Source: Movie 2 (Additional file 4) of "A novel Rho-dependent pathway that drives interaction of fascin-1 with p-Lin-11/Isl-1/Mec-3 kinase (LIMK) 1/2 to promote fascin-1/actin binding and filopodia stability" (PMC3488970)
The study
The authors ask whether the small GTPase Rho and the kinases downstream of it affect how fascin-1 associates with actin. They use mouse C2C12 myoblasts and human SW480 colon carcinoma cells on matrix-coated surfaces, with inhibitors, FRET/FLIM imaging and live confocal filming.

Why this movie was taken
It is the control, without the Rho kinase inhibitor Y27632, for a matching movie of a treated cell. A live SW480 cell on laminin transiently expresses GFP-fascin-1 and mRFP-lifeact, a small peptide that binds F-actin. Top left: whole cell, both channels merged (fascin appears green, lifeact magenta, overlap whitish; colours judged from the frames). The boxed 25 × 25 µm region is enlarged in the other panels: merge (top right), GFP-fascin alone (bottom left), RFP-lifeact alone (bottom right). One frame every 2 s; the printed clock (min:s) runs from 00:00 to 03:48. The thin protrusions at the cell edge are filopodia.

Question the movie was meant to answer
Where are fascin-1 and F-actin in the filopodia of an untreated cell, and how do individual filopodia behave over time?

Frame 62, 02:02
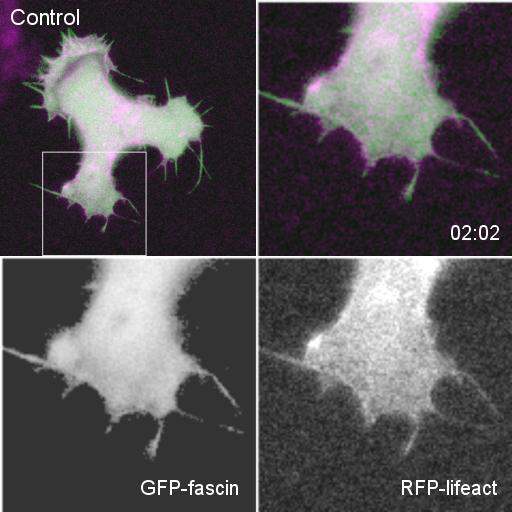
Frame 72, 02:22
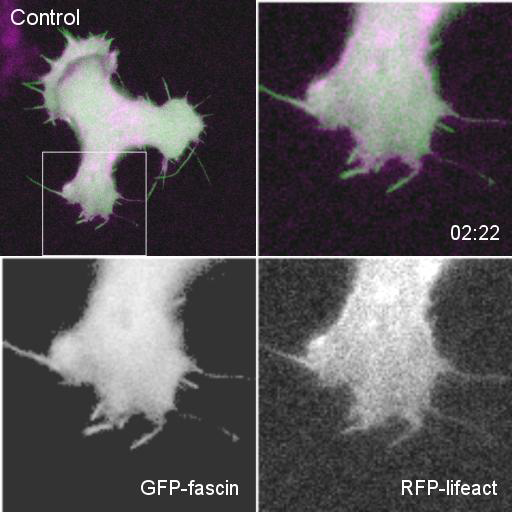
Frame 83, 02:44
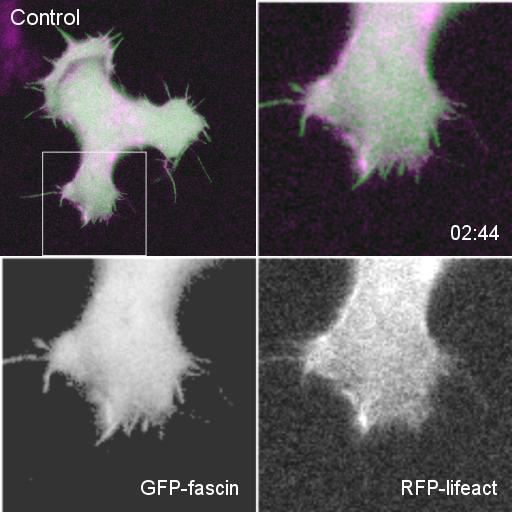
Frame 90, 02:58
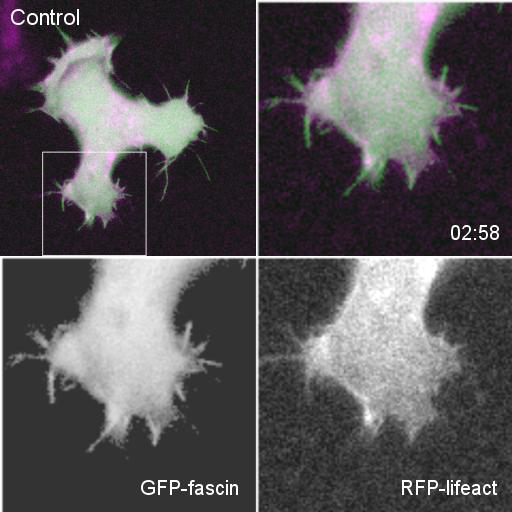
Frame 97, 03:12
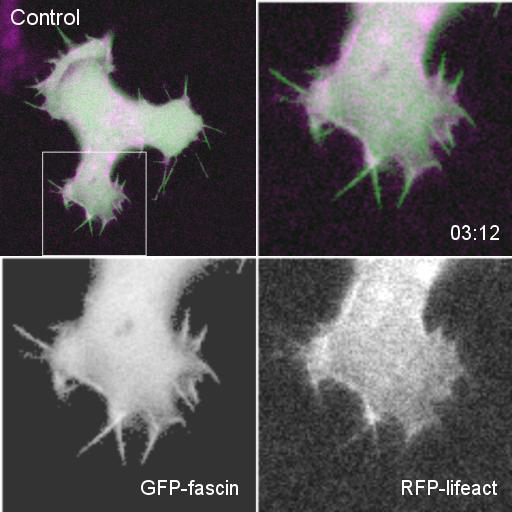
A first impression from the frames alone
Lobe switches together from a few long filopodia to many short ones. Seen: around 01:56-02:10 the lobe has smooth arcs between only a few projections. By 02:36-02:58 short fascin-lined shafts appear at three separated places: a comb on the lower edge, a tuft at the left corner and a fan on the right flank. A crowded margin was also present at 00:00 and near 00:50-01:10. Over the same period the right lobe becomes smoother. The notes stress that neighbours act independently, so a shared change within about 30 s is unexplained. Inference: a lobe-wide change (a small-GTPase pulse, membrane tension, or actin and fascin freed by absorbed bundles) could set initiation, while extension stays local. Two crowded phases are too few to claim a period.

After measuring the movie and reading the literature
Cell lobe re-advances and sprouts short filopodia
Over about a minute and a half, one lobe of one filmed cancer cell lost most of its long finger-like protrusions and then grew many short ones, one side after another, while its edge turned from shrinking to spreading.

The first reader's observation holds for one event, in one lobe of one cell. Protrusions shorter than 2.5 µm average 3.4 before frame 75, never above 6, then 9.1 in frames 80-95. Long ones fall from 5.6 to 1.0, starting earlier. The rise is strong on the lower edge and right flank and modest at the left corner. It is not a focus or display change: spikes grow out one after another in both channels, brightness is steady, and the right lobe changes in the opposite direction.

'Together' needs softening. Births run from the lower edge (134-162 s) to the left corner (152-158 s) and the right flank (160-176 s). Edge advance is staggered too, 146 s below and 186 s on the right. Synchrony tests are marginal (P 0.03-0.14).

The cause is untested, because no signalling or tension sensor was filmed. The best-supported account is ordinary. The lobe's area bottoms at frame 63 and then grows 18%. On the lower edge, two long filopodia swing sideways and are overrun by an actin-lit sheet, from which a comb of spikes emerges. On the right flank a sheet fills between new spikes. In one other movie of three, with soluble GFP showing the sheet directly, one sheet swells and fascin spikes follow within about 20 s.

Several measurements go against this. The link between births and local advance (P = 0.02 in the best of four windows) rests on this one wave: 10 of 13 births inside it advance, but only 3 of 8 outside. The three early left-corner births come with hardly any advance, and right-flank spikes precede most of the sheet. Growth and spike number show no clear order in this movie. The right-flank sheet is not measurably poorer in fascin. A lobe-level signal acting on initiation remains possible. The Rho-kinase-inhibited cell shows no burst, but it is a single different cell.

The source paper describes single filopodia over 1-3 minutes, and its figures crop a different lobe of this cell. The nearest known work already describes filopodia starting during lamellipodial protrusion and moving sideways; others describe filopodia being overrun, alternation with lamellipodia and Rac/Rho coupling to such cycles. What is left as new is the staggered order round one lobe, seen once. Filming several lobes longer with a volume marker would show whether spike births rise where the sheet does not advance.

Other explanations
1. A lobe-wide signal (GTPase pulse or tension drop) acting on filopodium initiation itself. For: three sectors rise within about 40 s; the left tuft comes with hardly any advance; right spikes precede most of the sheet. Against: staggered order, marginal synchrony, weak left rise. Untested, not excluded; about 20%. It could also act upstream of the sheet.
2. Actin and fascin freed from absorbed bundles feed new ones. For: long filopodia are lost just before the burst. Against: nothing measured; one event. Untested; about 5%.
3. Independent filopodia coinciding by chance. Uniform-time P 0.03-0.14, shift P 0.03-0.07. About 8%.
4. Focus or display change. Against: spikes grow out one after another, in both channels; the long left filopodium stays visible into the burst; the right lobe changes oppositely; brightness is steady. For: sharpness dips 10%, and the right long filopodia fade as dotted lines, which may be lifting out of focus. About 2% for the burst.

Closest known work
Nearest: PMC2910478 (opened, passages): filopodia are initiated and elongated during lamellipodial protrusion, project when the edge retracts, and lateral filopodia move along the edge and merge. Same: initiation in the protrusion phase, sideways movement of old filopodia. Differs: slower, over minutes. Left as new: only the staggered order round one lobe within about 40 s, and a left tuft with little advance, each seen once.
PMC4167701 (opened, passages): lamellipodium advances along and overruns filopodia in protrusion-retraction cycles. Differs: adhesion is the subject.
PMC2639383 (opened, passages): fibroblasts spread by repeated cycles of filopodia then lamellipodia. Differs: first spreading.
PMC10724141 (opened, passages): Rac activity is coupled to local protrusion and Rho to retraction in A431 cells. Differs: filopodium number is not the readout in passages read.
PMC8942371 (abstract only): Rac1/RhoA timing of protrusion and retraction.

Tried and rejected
Simultaneous change: rejected, sectors are staggered. Focus or display artefact: rejected for the burst. A period from earlier crowded phases: not supported, though the whole-cell view shows a fairly crowded start (5.0). Whole-cell burst: totals vary 12% and neighbouring eighths of the cell correlate at 0.0, while similar counting does recover the lobe burst (1.3 to 6.8). Control and Y27632 cells cannot be told apart by this variability (0.12 and 0.10). First S7 spike count gave no link (-0.25), because its ring lay inside the thin sheet; a corrected outline gave 0.91, so that is a second attempt. Lag analysis of growth against spike count in the main movie gave no order. Fascin-poor new edge: not confirmed on the right flank. Top lobe could not be segmented.

